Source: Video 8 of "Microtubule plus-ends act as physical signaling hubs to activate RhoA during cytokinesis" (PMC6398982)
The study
The authors use live TIRF microscopy, which images only a thin layer next to the coverslip, on dividing Drosophila S2 cells flattened on concanavalin A. They ask how microtubules and cytokinesis regulators relate to RhoA activity at the cell cortex.

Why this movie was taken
It follows Polo kinase and active RhoA in the same cell, with no inhibitor or RNAi mentioned. Polo-EGFP (green) reports Polo kinase, which in Drosophila also binds interphase microtubules. RFP-tagged Rhotekin (red) is a reporter of active, GTP-bound RhoA. Layout: Polo-EGFP top left, Rhotekin top right, merge bottom left, clock (min:s) bottom right; channel labels are seen in the first frame. Parts of neighbouring cells are also in view. The clock runs from 00:00 to 10:12; frames were taken every 5 s after anaphase onset, but whether 00:00 is exactly anaphase onset is not stated. Each time point seems to be repeated in the file. Scale bar 5 µm.

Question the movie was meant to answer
Where and when does the active-RhoA reporter change during division, and how does its distribution compare with that of Polo?

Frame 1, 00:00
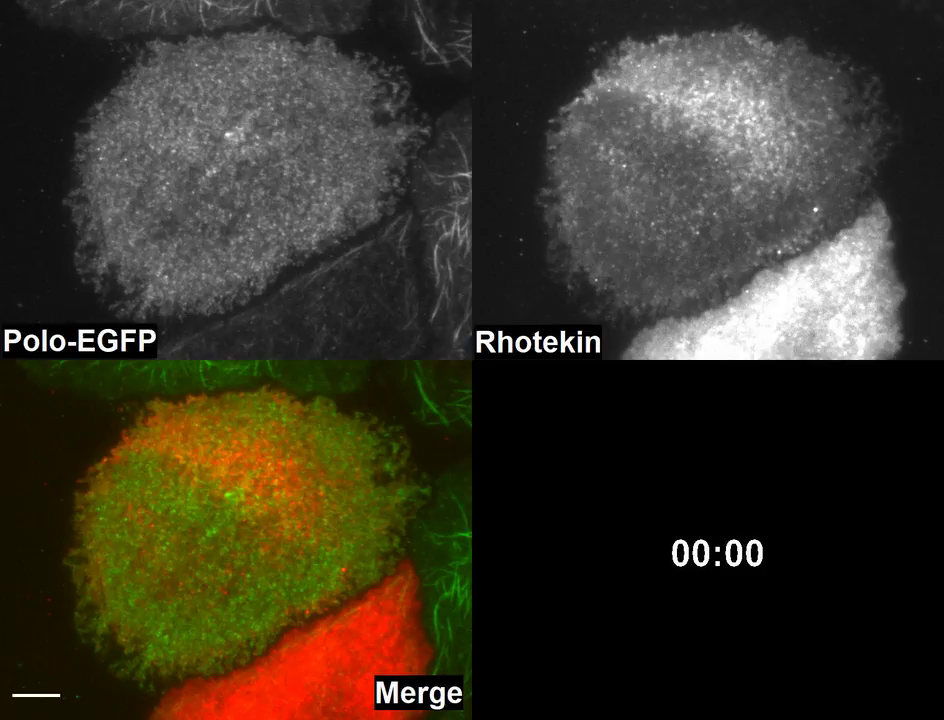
A Drosophila S2 cell, spread flat on concanavalin A, is entering the stage when it must choose where to divide. In animal cells generally, the GEF Ect2 (Pebble in flies) loads RhoA with GTP at the equatorial cortex after anaphase onset, and active RhoA drives formin-dependent actin assembly and myosin II activation to build the contractile ring. Polo kinase promotes this step in other work, partly by helping centralspindlin recruit Ect2, and anaphase microtubules are thought to deliver these cues. The movie asks whether Polo gathers on microtubules near the cortex, and whether RhoA activity follows it there.

At present Polo is spread as fine puncta over the basal cortex, with only a small brighter cluster near the cell centre, perhaps microtubule ends or part of the spindle reaching the TIRF layer. Interphase neighbours instead carry Polo along long microtubules, so this cell's Polo is in a different, mitotic-type distribution. The Rhotekin reporter is already uneven: it is enriched in a broad, off-centre zone on one side, with no narrow equatorial band and no matching Polo enrichment. RhoA is therefore probably active there before visible Polo patterning, although closer membrane contact could contribute. The very bright neighbour probably just expresses more reporter.

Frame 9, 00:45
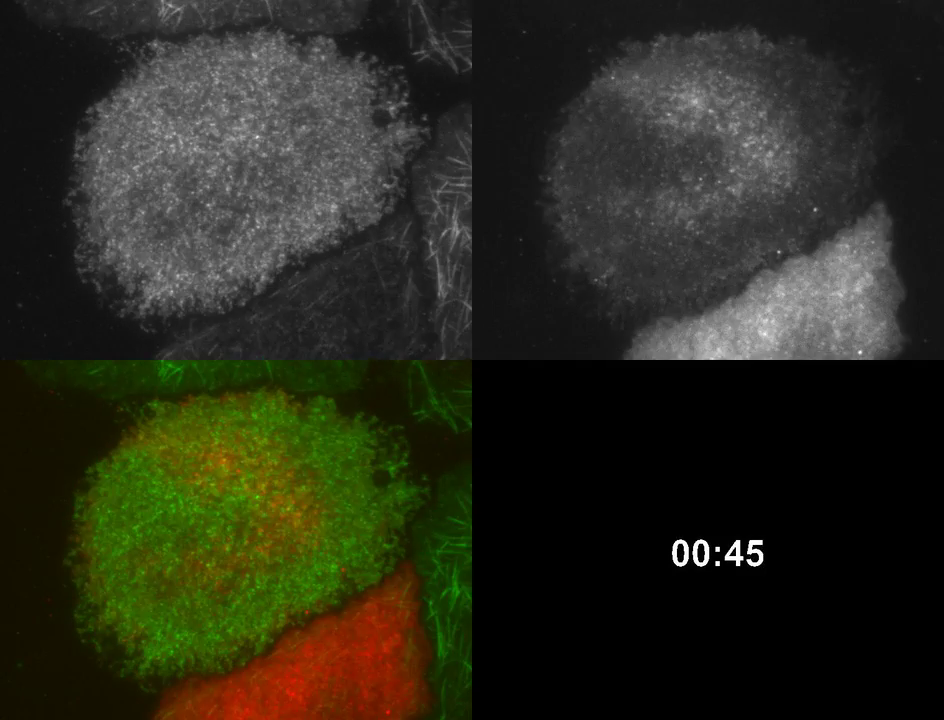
The cell is redistributing RhoA activity across its basal cortex, without yet focusing it into a furrow band. The Rhotekin zone has withdrawn from the nearby cell margin and curves further around a reporter-poor centre, with a weaker patch now appearing on the centre's far side, so a one-sided patch is becoming a partial arc. Such a shift within 45 s fits RhoA's rapid cycling: a GEF such as Pebble probably activates it at new sites while GAPs switch it off at the old ones. Spindle-derived cues may be steering this, but cortical flow or altered membrane contact could contribute. The late overall drop in Rhotekin is not evidence of RhoA inactivation, because the neighbour dims too.

Polo remains as dispersed puncta, with no enrichment matching the arc. Its small central cluster has shrunk to a faint clump by 00:15 and is no longer distinct by 00:45, so that contact with the basal layer was brief. RhoA activity is therefore rearranging before any visible Polo-decorated microtubules gather at this cortex, although Polo acting outside the TIRF layer would be missed.

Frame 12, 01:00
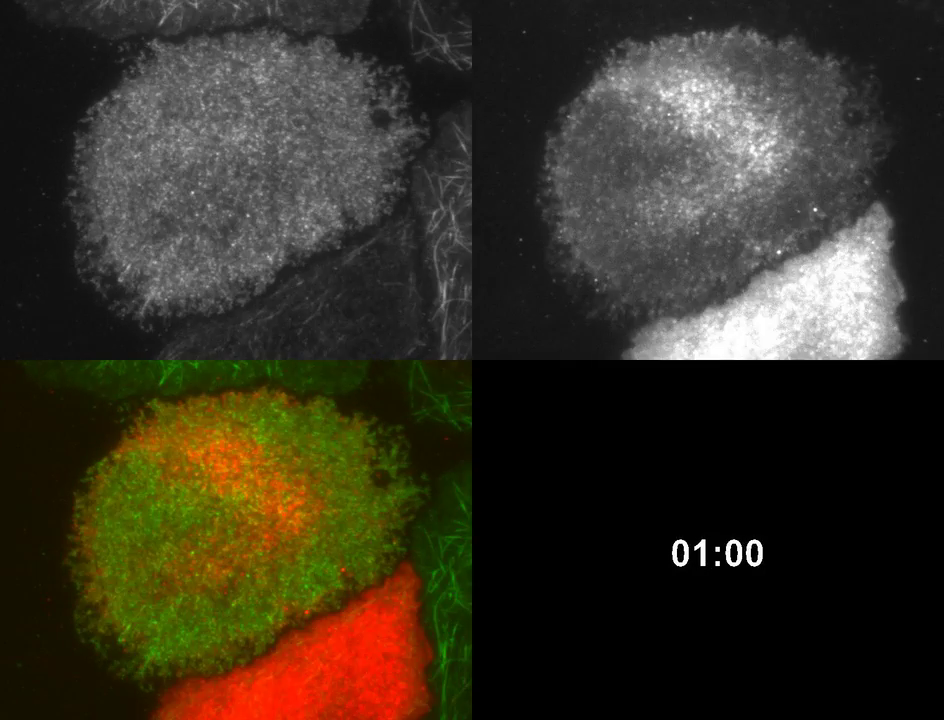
The cell is keeping its RhoA activity in the same partial arc and perhaps starting to compact it. The strongest Rhotekin signal still runs obliquely along one side of the cell centre, with the weaker limb curving round to the far side. The inner edge of the arc now extends slightly into the reporter-poor centre, while the cortex outside it, toward the margins, stays low. A zone that holds its place for 15 s suggests continuing local activation by a GEF, probably Pebble, against GAP-driven turnover. Cortical flow could also draw it inward, and this small change does not separate the two.

The brighter Rhotekin is not a burst of RhoA activation, because the non-dividing neighbour brightens by a similar proportion, which points to an imaging fluctuation. Polo's overall level does not change over these 15 s. It remains evenly punctate, with no microtubule-like lines or enrichment along the arc, so the RhoA pattern still has no visible Polo counterpart in the basal layer.

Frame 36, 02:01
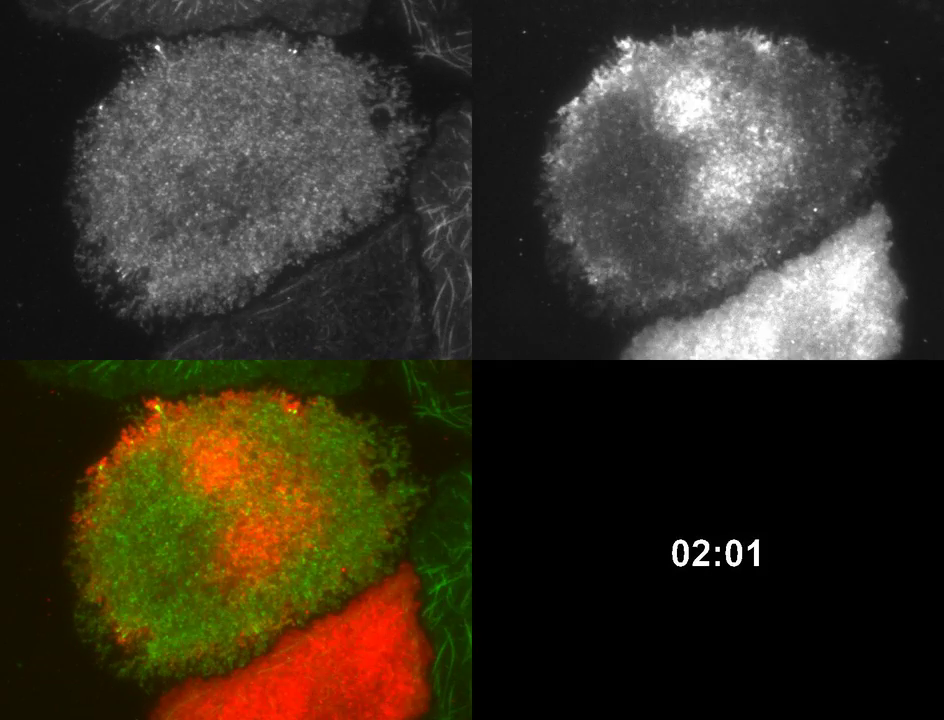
The cell is gathering RhoA activity into a broad central band while switching on new foci at its margin. The weaker far limb of the arc retreats by about 01:31, the cortex on that side becomes more uniformly reporter-poor, and by 02:01 the band has resolved into two dense Rhotekin patches. This rise is probably real, because the neighbour does not brighten with it. Local GEF activation plus GAP clearance could produce it, and actomyosin flow could help concentrate the patches. Sampling speeds up from every 15 s to every 5 s after 01:15, so anaphase onset was probably recognised about then.

Polo gains its first clear margin contact at 01:15, a bright spot with a short inward tail, probably a microtubule tip. Rhotekin there is no higher than on the flanking margin at that moment, then exceeds it by about 01:36. At the opposite edge a Polo spot likewise precedes a small local Rhotekin patch, and more Polo spots and RhoA-rich margin follow. At these first sites Polo therefore comes before local RhoA activation, as expected if tips deliver activators, with centralspindlin and Pebble as likely partners. Two sites do not establish a rule, and the central patches still lack matching Polo in the basal layer.

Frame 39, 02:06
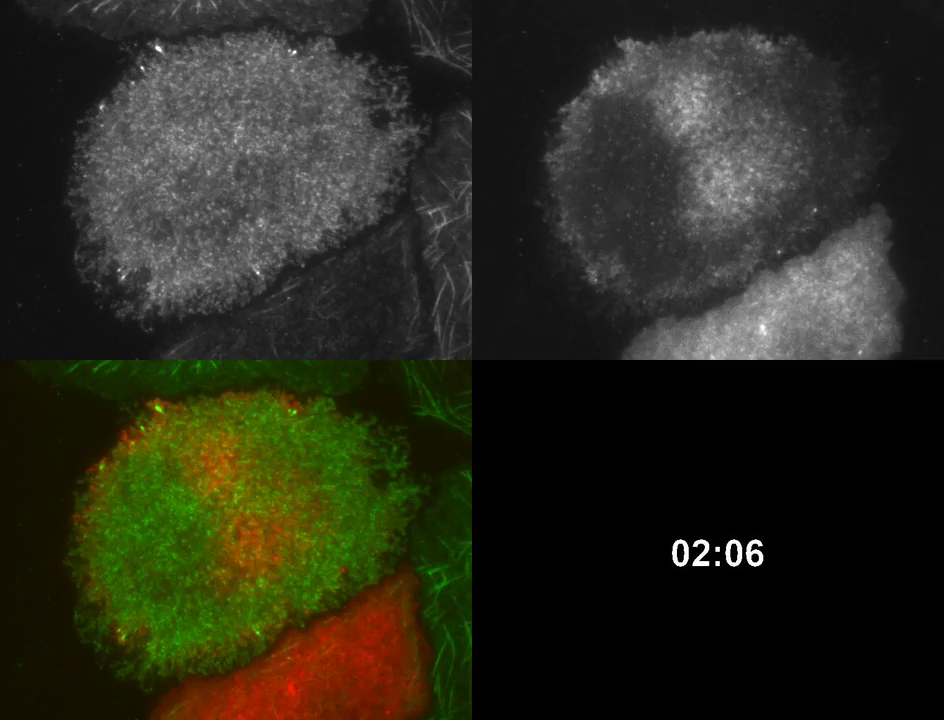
The cell holds its RhoA pattern over these 5 s while a little more Polo appears at its margin. Rhotekin weakens across the central band and edge, but the non-dividing neighbour dims strongly too, so this is mainly an imaging fluctuation rather than GAPs switching RhoA off. The two central patches stay in place and remain joined as an oblique band beside the reporter-poor cortex. They stand out less sharply, so part of their density at 02:01 may also have been fluctuation.

Polo now marks an extra spot on the RhoA-rich margin, and short streaks at the opposite edge become clearer, one of them beside a small Rhotekin-rich patch. Polo's overall level is unchanged, so these are local gains, probably further microtubule tips reaching the cortex. Polo and RhoA activity thus still coincide at scattered edge sites, while the central band lacks matching Polo. Five seconds is too short to show whether these new contacts raise local RhoA activity.

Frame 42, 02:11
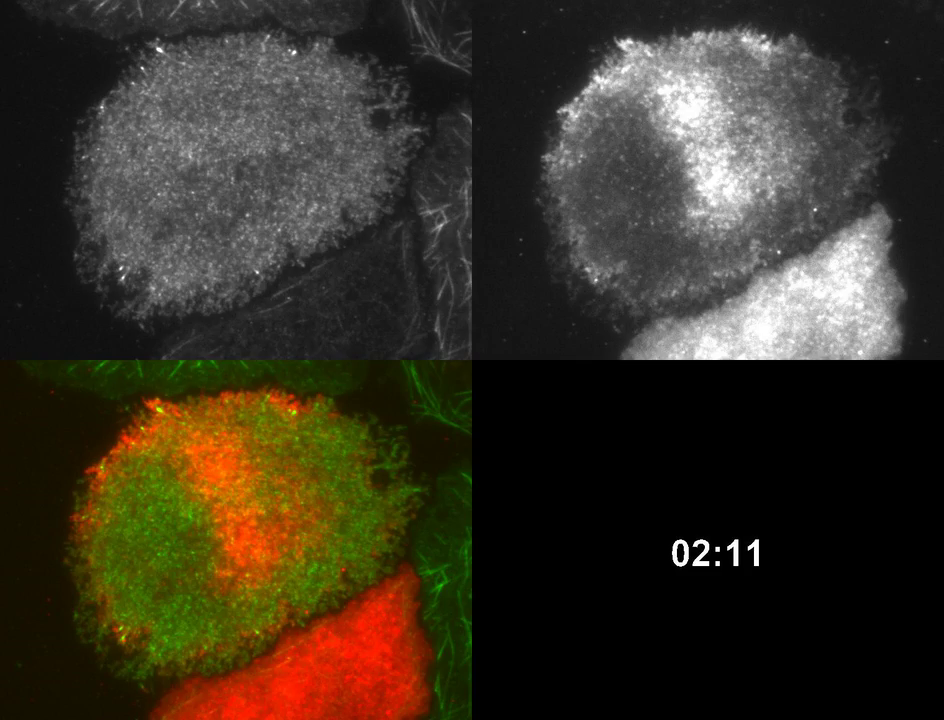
The cell keeps its RhoA activity in the same oblique central band, whose two patches now look more like one continuous strip. The band has not moved: it still ends abruptly against the reporter-poor cortex on one side and fades gradually on the other. The strong Rhotekin rise is not a burst of GEF activity, because the non-dividing neighbour brightens about as much, reversing the dip at 02:06. That brightening, with the brightest areas near saturation, could also make the gap between patches look filled, so true joining is only possible. A boundary that survives these swings probably reflects RhoA being held active on one side and kept inactive on the other.

Polo keeps the same overall level, and its spots persist along the RhoA-rich margin and at the opposite edge. No Polo lines or clusters appear over the central band, so Polo and RhoA activity still coincide only at the edges in this layer.

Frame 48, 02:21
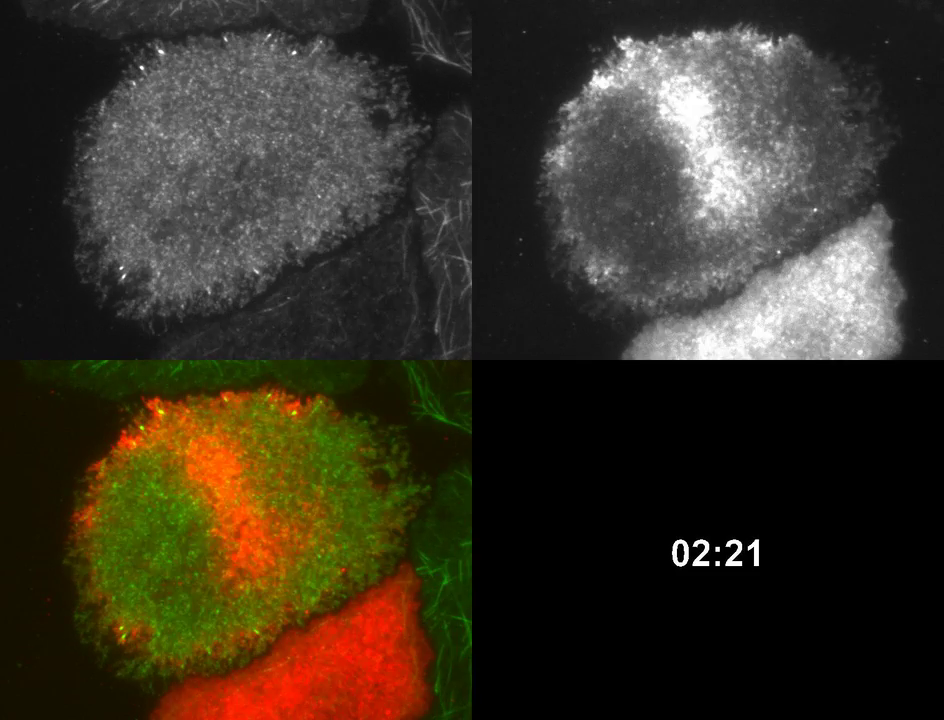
The cell is probably tightening its RhoA activity into a narrower, continuous central strip. By 02:21 the two Rhotekin patches are linked, and the diffuse shoulder on the side away from the reporter-poor cortex has thinned, while the sharp boundary stays in place. The neighbour is no brighter than at 02:11, so the joining I called only possible now looks more convincing. Most of the narrowing falls in the last 5 s, after a brighter frame, so its extent is uncertain. GAP-driven inactivation at the flank, with a GEF such as Pebble sustaining the core, could trim the zone this way; cortical flow toward the strip could also contribute.

Polo now marks more short spots and streaks along the RhoA-rich margin nearest the band's upper end, where Rhotekin is also strong. These are probably further astral microtubule tips reaching the cell edge. The strip itself still has no matching Polo lines, so its RhoA activity does not depend on visible Polo accumulation in this layer.

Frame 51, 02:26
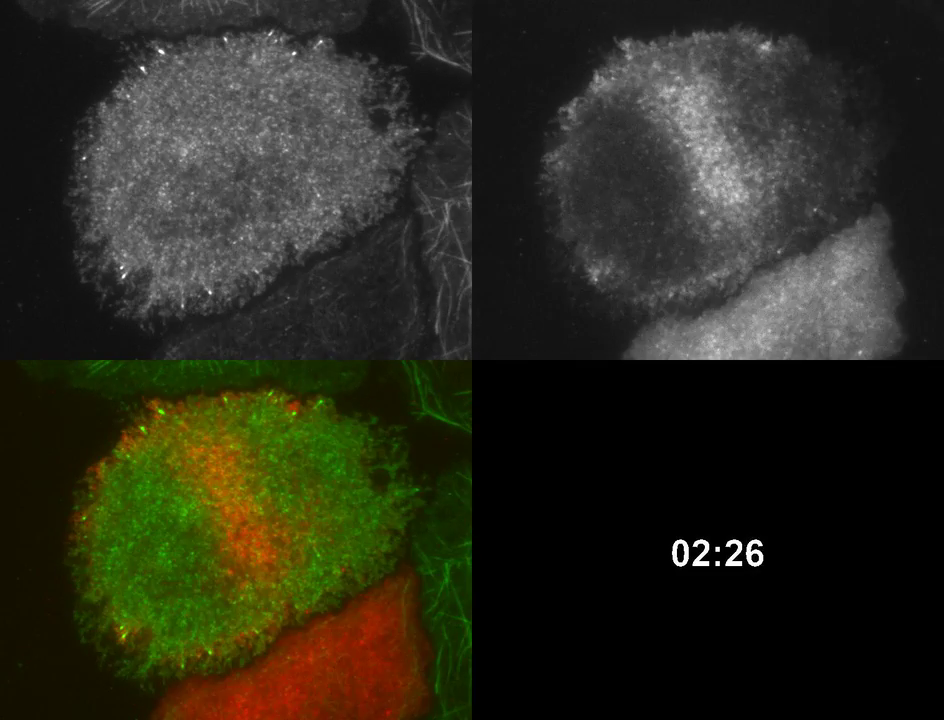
The cell keeps its RhoA activity in one continuous oblique strip while Polo reaches more of its margin. The large drop in Rhotekin is not GAP-driven inactivation, because the non-dividing neighbour dims by a similar proportion. The dimmer frame is useful: with saturation gone, no gap separates the two former patches, which strengthens the case that they have joined. The upper part no longer outshines the lower, so RhoA activity may be evening out along the strip, though the earlier saturation makes this tentative. The sharp side still borders reporter-poor cortex and the other flank still fades gradually, so inactivation there is incomplete.

Polo spots on the upper margin stand out more strongly, and others appear on the side and lower edges, including places with only modest Rhotekin. These are probably astral microtubule tips arriving around the periphery, so Polo arrival alone does not seem to set how active RhoA becomes. The strip still lacks matching Polo.

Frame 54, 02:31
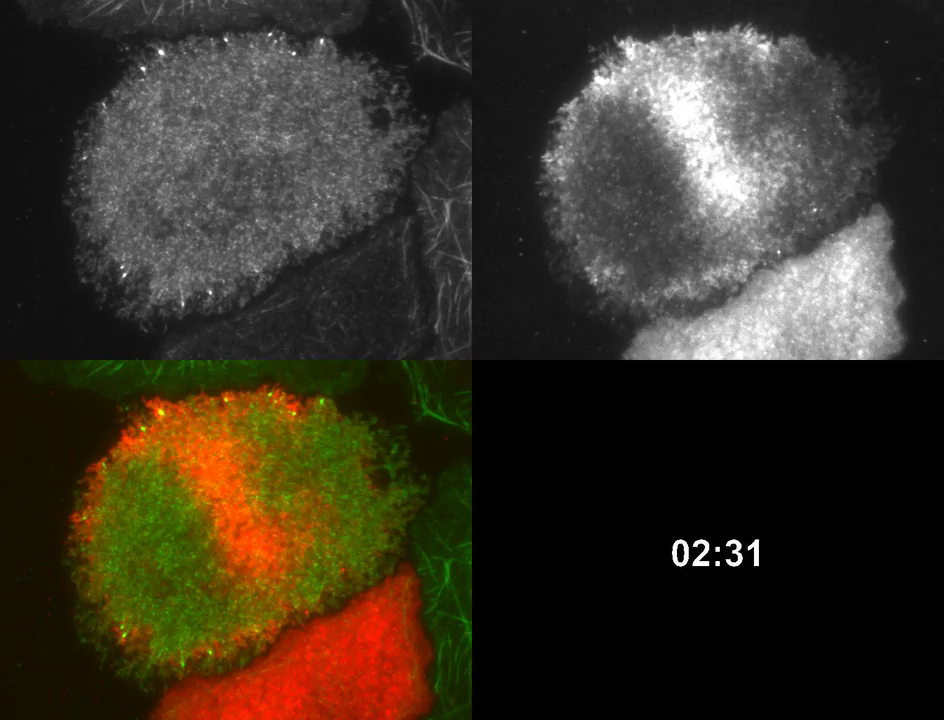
The cell holds its RhoA activity in the same oblique strip over these 5 s. The strong Rhotekin rise is not a burst of GEF activity, because the non-dividing neighbour and even the reporter-poor cortex brighten as well, reversing the dip at 02:26. The strip's core is near saturation again, so the possible evening-out along its length cannot be tested here.

The layout is informative. The strip merges with the RhoA-rich margin at its upper end, but at the other it fades before reaching the edge facing the neighbour. Activation is therefore still lopsided, and if this is the future furrow, it does not yet span the basal cortex. The less sharp flank keeps a diffuse shoulder, mainly beside the lower half, where inactivation probably lags.

Polo spots persist around the periphery, several on the RhoA-rich upper margin, so these probable microtubule tips are not all fleeting contacts. Polo's overall level barely changes, and the strip still lacks matching Polo.

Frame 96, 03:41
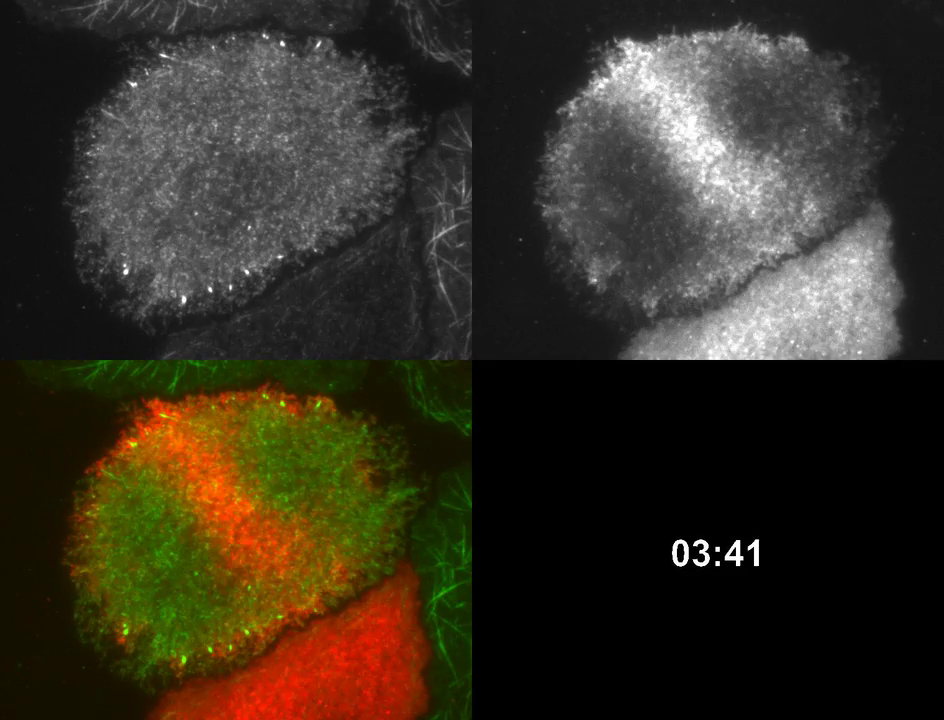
The cell is turning its lopsided RhoA strip into a belt between two quiet domains, which makes it much more likely to be the future furrow. On the formerly diffuse flank, the upper cortex clears progressively into a rounded Rhotekin-poor area, clear by about 03:06, opposite the older one. These are probably the two polar territories, where GAPs outpace GEF activity. Over roughly the same period, the strip's faint lower end fans out toward the edge facing the neighbour, nearly completing a path across the basal cortex, though it remains weaker and broader there. Spreading GEF activation, probably by Pebble, could extend it this way, with cortical flow contributing. The neighbour dims modestly, so part of the final drop is imaging.

From about 03:06, Polo streaks lengthen inward from the margin near the strip's upper end, probably along microtubules rather than only at their tips. Polo spots also strengthen along the opposite edge, but most of the strip still has no Polo match. By 03:41 the Polo spots and the Polo-rich cell body at the strip's upper end sit about 0.4 µm further in, perhaps the first pull of an equatorial contraction.

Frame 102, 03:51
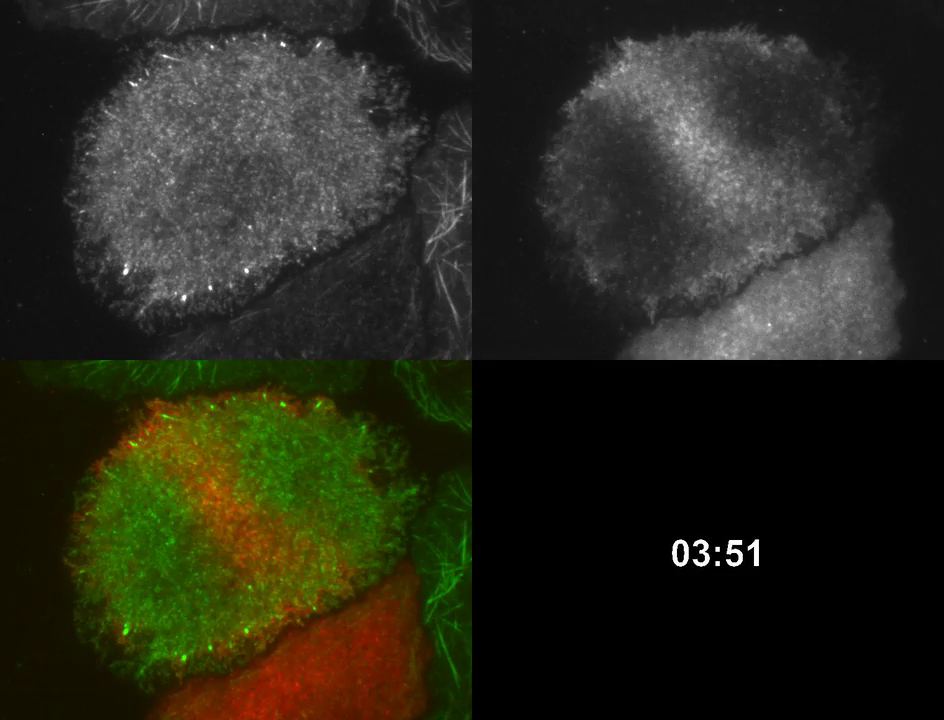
The cell keeps its RhoA activity in the same oblique belt between two quiet polar domains, with no clear change in position or width over 10 s. The strong Rhotekin drop, mostly in the last 5 s, is not RhoA being switched off, because the non-dividing neighbour dims by a similar proportion. With saturation gone, the belt can be followed from the upper margin to the edge facing the neighbour. This supports the near-complete path noted at 03:41, though its lower half is still broader and more diffuse. GEF activation there is probably less focused so far, or flow has not yet compacted it.

Polo contacts turn over while their overall arrangement persists. Several spots stay on the lower edge, others there fade or shift, and an additional spot stands out on the margin of the upper polar domain. The inward streak near the belt's upper end looks shorter, as expected if these are dynamic microtubule tips. Polo's overall level is unchanged and shows no enrichment along the belt.

